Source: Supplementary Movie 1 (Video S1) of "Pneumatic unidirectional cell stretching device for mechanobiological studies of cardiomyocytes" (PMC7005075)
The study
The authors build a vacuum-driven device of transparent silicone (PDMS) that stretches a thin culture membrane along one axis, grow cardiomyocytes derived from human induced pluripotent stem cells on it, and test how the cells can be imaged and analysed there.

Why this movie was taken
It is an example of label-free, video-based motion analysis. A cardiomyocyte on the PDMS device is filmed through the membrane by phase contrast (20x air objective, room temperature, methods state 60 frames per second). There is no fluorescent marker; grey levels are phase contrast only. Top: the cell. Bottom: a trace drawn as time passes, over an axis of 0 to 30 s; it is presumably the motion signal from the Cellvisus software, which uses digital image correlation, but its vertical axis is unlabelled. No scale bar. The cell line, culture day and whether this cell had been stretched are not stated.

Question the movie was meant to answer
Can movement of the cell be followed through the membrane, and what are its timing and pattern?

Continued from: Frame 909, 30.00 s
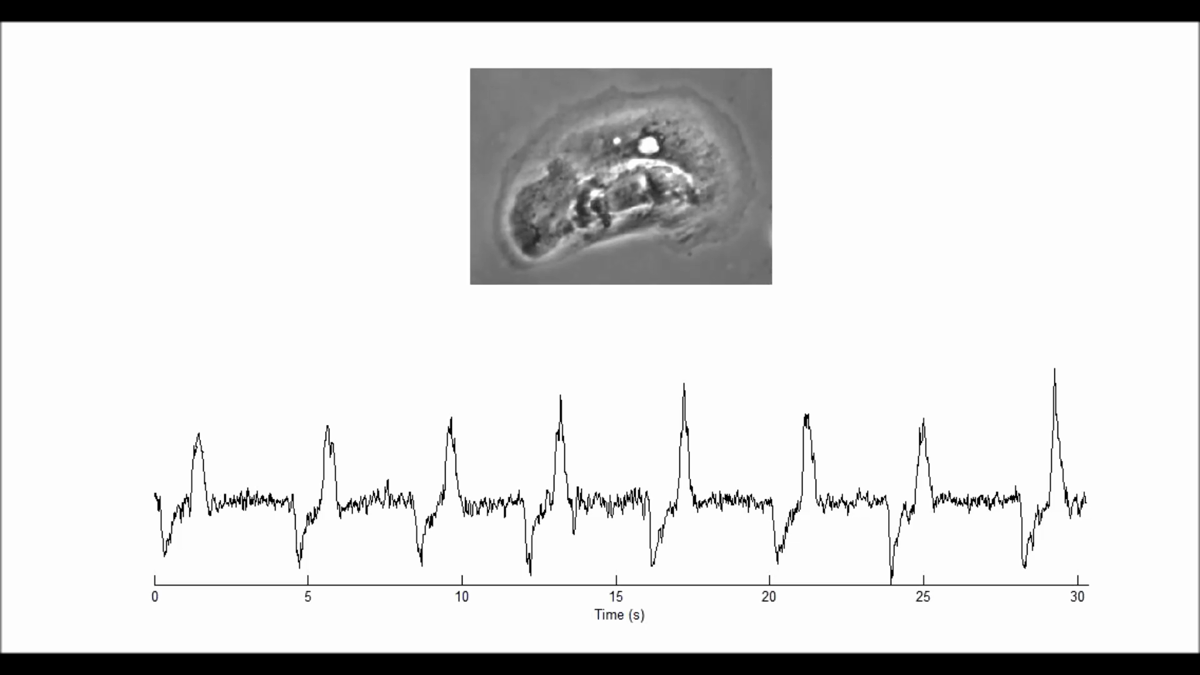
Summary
A single, spread cardiomyocyte beats eight times in 30 s without visible neighbours or a visible stimulus, so it is probably self-firing. In such cells generally, spontaneous depolarisation triggers calcium release, myosin shortens the myofibrils, and calcium removal lets the cell re-lengthen. Here only motion is seen.

The trace is best read as velocity, as in related image-correlation work [PMC3984432]. Each beat has a shortening lobe (fastest near 0.35, 4.7, 8.7, 12.2, 16.2, 20.3, 24.0 and 28.3 s), a contracted hold, and a re-lengthening burst about 1 s after fastest shortening (near 1.45, 5.65, 9.6, 13.2, 17.2, 21.2, 25.0 and 29.3 s). During shortening, the thick middle and the narrow end draw towards the junction between them, the tip bulges outward, and the concave edge moves inward and brightens, while the far lamella's rim and the streaks hardly move. Relaxation is staggered: the middle recoils first and overshoots its resting place, the narrow end follows about 0.3 s later, and the cell settles within about a second. Intervals of 3.5 to 4.4 s average 4 s, or 15 beats per minute. An apparent acceleration up to 12.2 s did not persist.

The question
The movie answers this clearly for timing and pattern, but only partly for mechanics. The cell's texture stays sharp enough through the membrane for landmarks to be followed, and their motion matches the trace in all eight beats. The bare membrane beside the cell shows no clear beat, and resting frames look alike apart from a slow drift shared with the background. The pattern is a fluctuating rhythm near 15 beats per minute, with quick shortening, a brief hold and an uneven re-lengthening that the single summed trace partly hides. The unlabelled vertical axis and missing scale bar prevent absolute measures of speed or shortening, and force and calcium are not measured; the companion calcium movie follows other cells. The trace runs about 1% ahead of the frame times, which barely affects intervals.

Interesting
1. In every beat the thick middle recoils before the narrow end and overshoots, usually by about twice its contraction displacement, but by about half the usual amount in beat seven. Inertia cannot explain this in so small a cell, so regions still shortened probably pull it across. In other stem-cell-derived cardiomyocytes, single sarcomeres compete in a tug-of-war and stretch beyond rest late in contraction [PMC13574337]. Confidence is high for the timing, moderate for the overshoot's size because thickness changes alter phase contrast, and low for the cause. Test with sarcomere labelling and local calcium imaging.

2. On the trace, the cell re-lengthens with a higher peak speed than it shortens in seven beats, and about equally in beat seven, although 13 similar cells in earlier work all took longer to relax than to contract [PMC3984432]. The overshoot adds to this peak. The peak varies almost twofold, but recoil speed at the middle's far edge varies by only about a tenth, so the trace overstates the variation. Confidence is moderate. Test with calibrated local motion maps at full frame rate, at room temperature and 37 °C.

3. The two deepest shortening lobes (12.2 and 24.0 s) follow the two shortest rests, so residual calcium could speed early contraction. However, some landmarks move nearly as fast in beat eight, after a long rest. Confidence is low. Test with programmed pacing intervals and calcium imaging. The reversal at 13.6 s need not involve calcium, because it falls as the overshooting middle swings back.

